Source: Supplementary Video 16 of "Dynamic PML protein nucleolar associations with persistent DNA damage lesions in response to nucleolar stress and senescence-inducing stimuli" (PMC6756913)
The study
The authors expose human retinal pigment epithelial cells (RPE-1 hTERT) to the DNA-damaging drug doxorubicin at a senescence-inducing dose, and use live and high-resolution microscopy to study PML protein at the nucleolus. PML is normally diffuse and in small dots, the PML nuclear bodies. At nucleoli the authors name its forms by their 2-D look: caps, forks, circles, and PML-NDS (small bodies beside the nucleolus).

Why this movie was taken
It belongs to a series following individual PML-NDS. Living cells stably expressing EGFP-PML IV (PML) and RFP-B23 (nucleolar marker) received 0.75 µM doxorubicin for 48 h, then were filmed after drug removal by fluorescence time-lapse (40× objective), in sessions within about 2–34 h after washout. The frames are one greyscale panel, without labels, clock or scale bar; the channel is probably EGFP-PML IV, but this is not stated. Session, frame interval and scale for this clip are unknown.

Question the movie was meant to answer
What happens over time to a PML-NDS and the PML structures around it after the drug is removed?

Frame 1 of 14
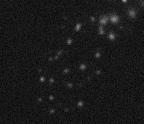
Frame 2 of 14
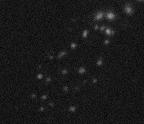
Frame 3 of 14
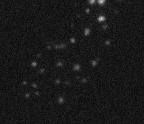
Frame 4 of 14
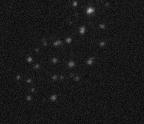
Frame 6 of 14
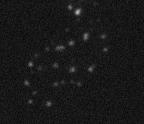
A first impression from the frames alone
The PML build-up shifts between two bodies that keep a fixed spacing, toward the candidate PML-NDS and away from the dim body. Seen: by eye, the dim body and the compact body stay about the same distance apart throughout, despite rotation and drift. The centre of the PML structure between them does not keep its place. It starts close to the dim body, which looks like the last bead of the row in frame 1. It ends touching the compact body, with a clear gap on the dim side. A change of viewing angle should usually also alter the spacing of the two flanking bodies, so tilt alone explains this poorly. Inference: PML is added mainly on the side facing the compact body, or the underlying surface (perhaps a nucleolus) moves or rolls within the chromatin. Directional growth toward a pre-existing PML body is more specific than general coating of a nucleolus and could be how a PML-NDS is recaptured.

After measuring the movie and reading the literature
Growing PML cap reaches a neighbouring PML body
In one cell, a new PML cap, probably on a nucleolus, grows lopsidedly between two PML dots that keep their spacing and ends beside the brighter one; the clip matches a cap-formation example already printed by the authors, so the brighter dot is probably an ordinary PML body rather than a recaptured nucleolus-derived structure.

What cannot be tested comes first: this file has no nucleolar channel and no depth, so neither the identity of the compact dot nor the cause of growth direction can be established.

The pixel observation holds, in one structure of one cell over 13 independent frames (frame 13 copies frame 12). A faint row of PML beads becomes an arched patch between two dots whose spacing stays at 25.6 +/- 0.96 px. The patch centre moves from 35% to 65% of the way from the dim to the compact dot, or from 44% if frame 1, measured slightly differently, is left out. The gap to the compact dot closes from 8.5 to 1.3 px. Signal rises about 4.4-fold. The movement is uneven: an early shift as beads merge, a plateau near 50% in frames 4-10, then dim signal added on the compact-dot side. The dim-side edge barely retreats in frames 2-12.

The PML-NDS reading does not hold. The text cites Video 16 for a PML-NDS fusing with a fork, but the images do not resemble Fig. 5F. They match Cap#3 of Fig. 4A panel by panel: a cap formed 43 h after doxorubicin addition, at 5-min intervals. The match is by eye. File order departs from the text elsewhere too: s008 shows the Fig. 5D event, s006 and s009 show cap genesis, s017 and s019 are 3-D rotations. So the clip was probably recorded before washout. The compact dot has no ring and does not merge.

Fixed spacing is not informative: 28 of 28 pairs among eight bodies vary by only 1.4-6.4%. It does argue against overall tilt: in frames 1-12 these bodies shift at most 2.9 px relative to the rest, the patch 5.7 px. Against my reading, leave-one-out shifts reach 6.2 px between frames 4 and 10, and in the last step the body just below the patch moves 3.8 px the same way. Rotation or parallax therefore explains part of the final approach.

In s006 the cap also drifts towards one flanking dot (0.58 to 0.43), although contact there is below the measurement limit. In s009 one-sided growth reaches a dot, by eye only. Three clips do not show that a dot attracts a cap: any drift between two dots must favour one.

Verdict: real, uneven growth of one PML cap, already printed in Fig. 4A; only the measurement is new. The group's later paper describes the same first step, diffuse PML accumulating around a nucleolar cap.

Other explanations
(1) Growth directed at, or recapture of, a PML-NDS at K (about 3%). For: K-side edge advances faster than the D-side edge. Against: K is a spot with no ring (sigma about 1.6 px) and no B23 evidence; the figure match puts the clip before washout; no merger in 13 frames; the centre is nearly still in frames 4-10. (2) Rotation, rolling or parallax explains most of the shift (about 15%; likely a contributor at frame 14). For: P moves the same way in frames 12-14 (3.8 px) and by +1.8 px in x in frames 1-12; between frames 4 and 10 leave-one-out shifts reach 6.2 px for K, 4.7 for Z and 3.6 for D, so deformations as large as the claimed shift occur. Against: in frames 1-12 the 8 bodies shift 0.4-2.9 px relative to the rest while the structure moves 5.7 px along D-K (4.8 px in x in the nuclear frame), and signal is added on the K side while the near side stays. (3) Dim body misidentified or noise (about 2%): D is well fitted and stays at x = 45.5-47.6 px in the nuclear frame, although the frame-1 bead row leaves the first step ambiguous.

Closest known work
Nearest, opened: PMC6756913 (source). Same: the event itself, shown as Fig. 4A Cap#3. Left over: only the measurement of its asymmetry relative to two neighbouring dots. PMC11466457 (eLife 2024, same group, opened by keyword): PML bowls start as diffuse PML accumulating around the nucleolar cap, then funnels, balloons and PML-NDS; passages read do not describe growth towards a PML body. Search hits only, not opened, so leads: PMC5708645 (nucleolar sub-compartments moving during rRNA synthesis inhibition) and PMC2854101 (PML body assembly dynamics in living cells).

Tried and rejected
D as noise: rejected. Constant spacing as a special feature: rejected, all 28 pairs are similarly constant. Whole-nucleus drift or rotation: similarity and affine registration and leave-one-out shifts explain only part in frames 1-12, perhaps much of frame 14; the frames 4-10 leave-one-out result is poor (up to 6.2 px). Same measurement in s006: drift found, but bright dots inside the early cap inflate its signal, the D-side gap sits at the 3-px selection limit in later frames, so contact there is not measured, and the opposite gap changes weakly (+0.26 +/- 0.13 px/frame). s009 was judged by eye only. Not run: pixel registration of the clip to the printed figure; a chance test over many caps; 3-D tracking; B23 tracking. Sandbox folders that I had not opened were not used.

